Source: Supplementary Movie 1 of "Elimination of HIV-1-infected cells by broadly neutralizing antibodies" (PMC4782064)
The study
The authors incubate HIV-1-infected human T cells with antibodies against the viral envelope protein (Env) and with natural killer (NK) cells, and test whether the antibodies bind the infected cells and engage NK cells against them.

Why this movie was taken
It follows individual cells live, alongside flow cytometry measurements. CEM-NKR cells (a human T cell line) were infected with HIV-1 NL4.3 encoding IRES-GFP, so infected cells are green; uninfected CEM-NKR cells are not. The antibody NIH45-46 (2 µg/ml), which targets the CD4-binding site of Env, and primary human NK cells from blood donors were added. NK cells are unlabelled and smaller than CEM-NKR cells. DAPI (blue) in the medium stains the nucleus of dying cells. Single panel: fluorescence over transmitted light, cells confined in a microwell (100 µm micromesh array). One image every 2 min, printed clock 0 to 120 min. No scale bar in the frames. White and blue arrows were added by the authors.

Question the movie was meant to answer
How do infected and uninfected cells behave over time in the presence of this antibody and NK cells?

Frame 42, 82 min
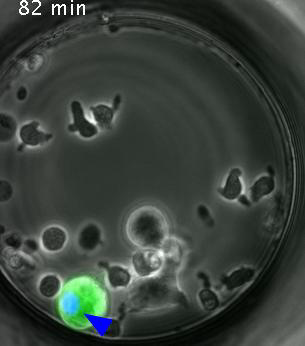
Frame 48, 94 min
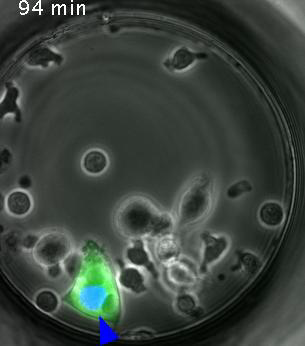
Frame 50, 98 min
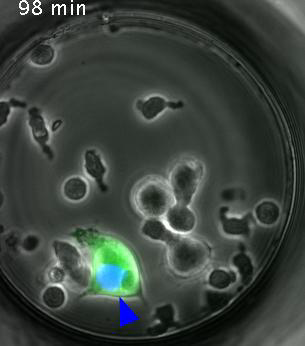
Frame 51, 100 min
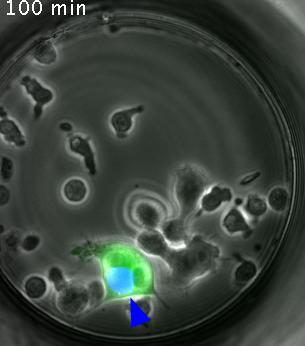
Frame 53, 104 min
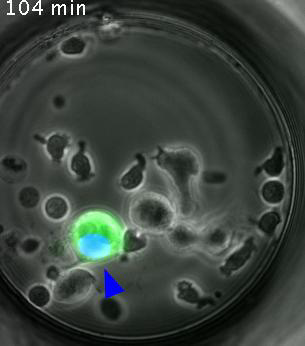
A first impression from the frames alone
A DAPI-positive cell is drawn from a sphere into an anchored, tensioned cone. Frames: after dye entry the cell grows a granular knob from about 84 min, becomes a cone by 94 min, and then holds a concave base between two tapered corners to 102 min. A dye-permeable cell would be expected to stay inert. Inference: either membrane resealing preserved enough ATP and actomyosin to contract, or the damaged surface became sticky and neighbours pulled it. The living cell showed no comparable anchors, so adhesion itself may have been gained after injury.

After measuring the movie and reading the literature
Dying HIV-infected cell stretched into a cone, then released
In one movie, one HIV-infected T cell that had already taken up a dye marking dying cells was drawn out for about 16 minutes into a cone with a granular knob and two wall-side threads, then rounded up; what stretched it could not be tested.

What cannot be tested comes first: this is one cell, dying once, in a paper with one movie. There is no actin, ATP or adhesion label, no NK-free control under the microscope, and two minutes pass between frames. The cause of the shape change is therefore inference.

What is seen. The infected cell blebs from 58 min, first shows DAPI at 72 min and has lost its blebs by 78 min. A granular knob remains. The cell lengthens from 72 px at 82 min to 97 px at 100 min. Its base follows the well wall until 94 min, then lifts, becoming straight and slightly concave while two corners trail as threads at 98-102 min. The knob stays nearly in place from 96 to 102 min as the body moves. Between 102 and 104 min the body jumps 41-43 px and the cell then rounds. The well does not drift. The first reader overstated the sphere at the start and the duration of the concave base, and did not mention the release.

What speaks for neighbours moving a stuck cell: clear contacts in 8 of 11 frames, and a body that nearly stops in the intervals from 88 to 92 min, when contacts are unclear.

What speaks against it: elongation is already full at 88-90 min without clear contact; the knob tip is free in 6 of 10 frames; and the living cell, also off the wall among neighbours in about 5 frames viewed, showed no such threads. That last comparison favours attachment gained after injury more than I first allowed. Against a strong claim, living uninfected cells taper too, in at least 6 of 16 frames, the living infected cell reached a higher elongation, about 1.9 against 1.49, and a living step reached 31 px. I keep passive displacement at about 0.5, with acquired stickiness and residual contraction at about 0.2 each.

Integrated GFP was 254,000 at 54 min, 258,000 at 102 min and 219,000 at 120 min. This cell had not burst, so remaining cohesive is not surprising. No lysed GFP cell is available as positive control.

The paper reports that infected cells change shape and take up DAPI; Fig. 1d jumps from 78 to 120 min, and the supplement has no time-lapse. The nearest paper opened, PMC2980494, describes slow blebbing NK-induced deaths with partly retained dye. What remains new is the cone-to-release sequence in this single cell.

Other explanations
(1) Surface or attachment gained after injury (reader's second idea): about 0.2 as the needed extra ingredient. For: 0 of 5 off-wall frames of the living infected cell show such threads, against 3 of 3 frames at 98-102 min. My first draft said the living cell had never left the wall; a check shows that was wrong. Against: living uninfected CEM cells show spikes or tapered corners in at least 6 of 16 frames viewed, though not clearly wall threads; one injured cell only; no adhesion marker.
(2) Active residual actomyosin contraction, with limited or resealed injury: about 0.2. For: GFP retained to 102 min; blebs lost at 74-78 min; shape held at 88-92 min without clear contact. Against: nuclear DAPI sum keeps rising to 98 min, which does not suggest early resealing; bleb loss may be passive; nothing reports force.
(3) Unresolved mixture, including an NK membrane tether for the right thread, which ends beside an NK-sized cell at 102 min but points at empty floor at 98-100 min: about 0.08.
(4) Drift, focus or mask artefact: about 0.02.

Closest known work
Nearest opened paper: PMC2980494. Same: single NK kills in microwells; slow deaths with partial dye loss, about half blebbing, distinct from fast bursting. Differs: no late cone, knob or threads in the passages read.
PMC3480409 (opened): thin NK-target nanotubes that form as cells separate, some lasting over 2 h. Differs: no DAPI+ cone in the passages read.
PMC6288192 (opened): apoptotic Jurkat T cells show dynamic blebbing over 4 h without early secondary necrosis; describes apoptopodia as a step of disassembly. Differs: UV/Fas, no NK cells.
PMC3171411 (opened): perforin can cause calcium influx and lipid flip-flop without propidium iodide entry; relevant to limited injury. Differs: no matching shape data.
PMC4490561 and PMC5216932: abstracts only.
Left as new: only the sequence itself in one DAPI+ target (cone, wall-side threads, release, rounding) with GFP kept. Ten title/abstract searches found no description of it, which is weak evidence of absence.

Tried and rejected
Drift and duplicate frames as cause: rejected. DAPI plateau as resealing: rejected, blue saturated. G-R map for GFP in threads: unreadable because of compression blocks. 'Knobs' near the blue arrow: mask artefacts. Claim that neighbours touch in nearly every frame: narrowed to 8 of 11. Claim that the living cell had never left the wall: withdrawn. The 41-43 px jump as proof of stored tension: withdrawn, a living step reached 31 px.

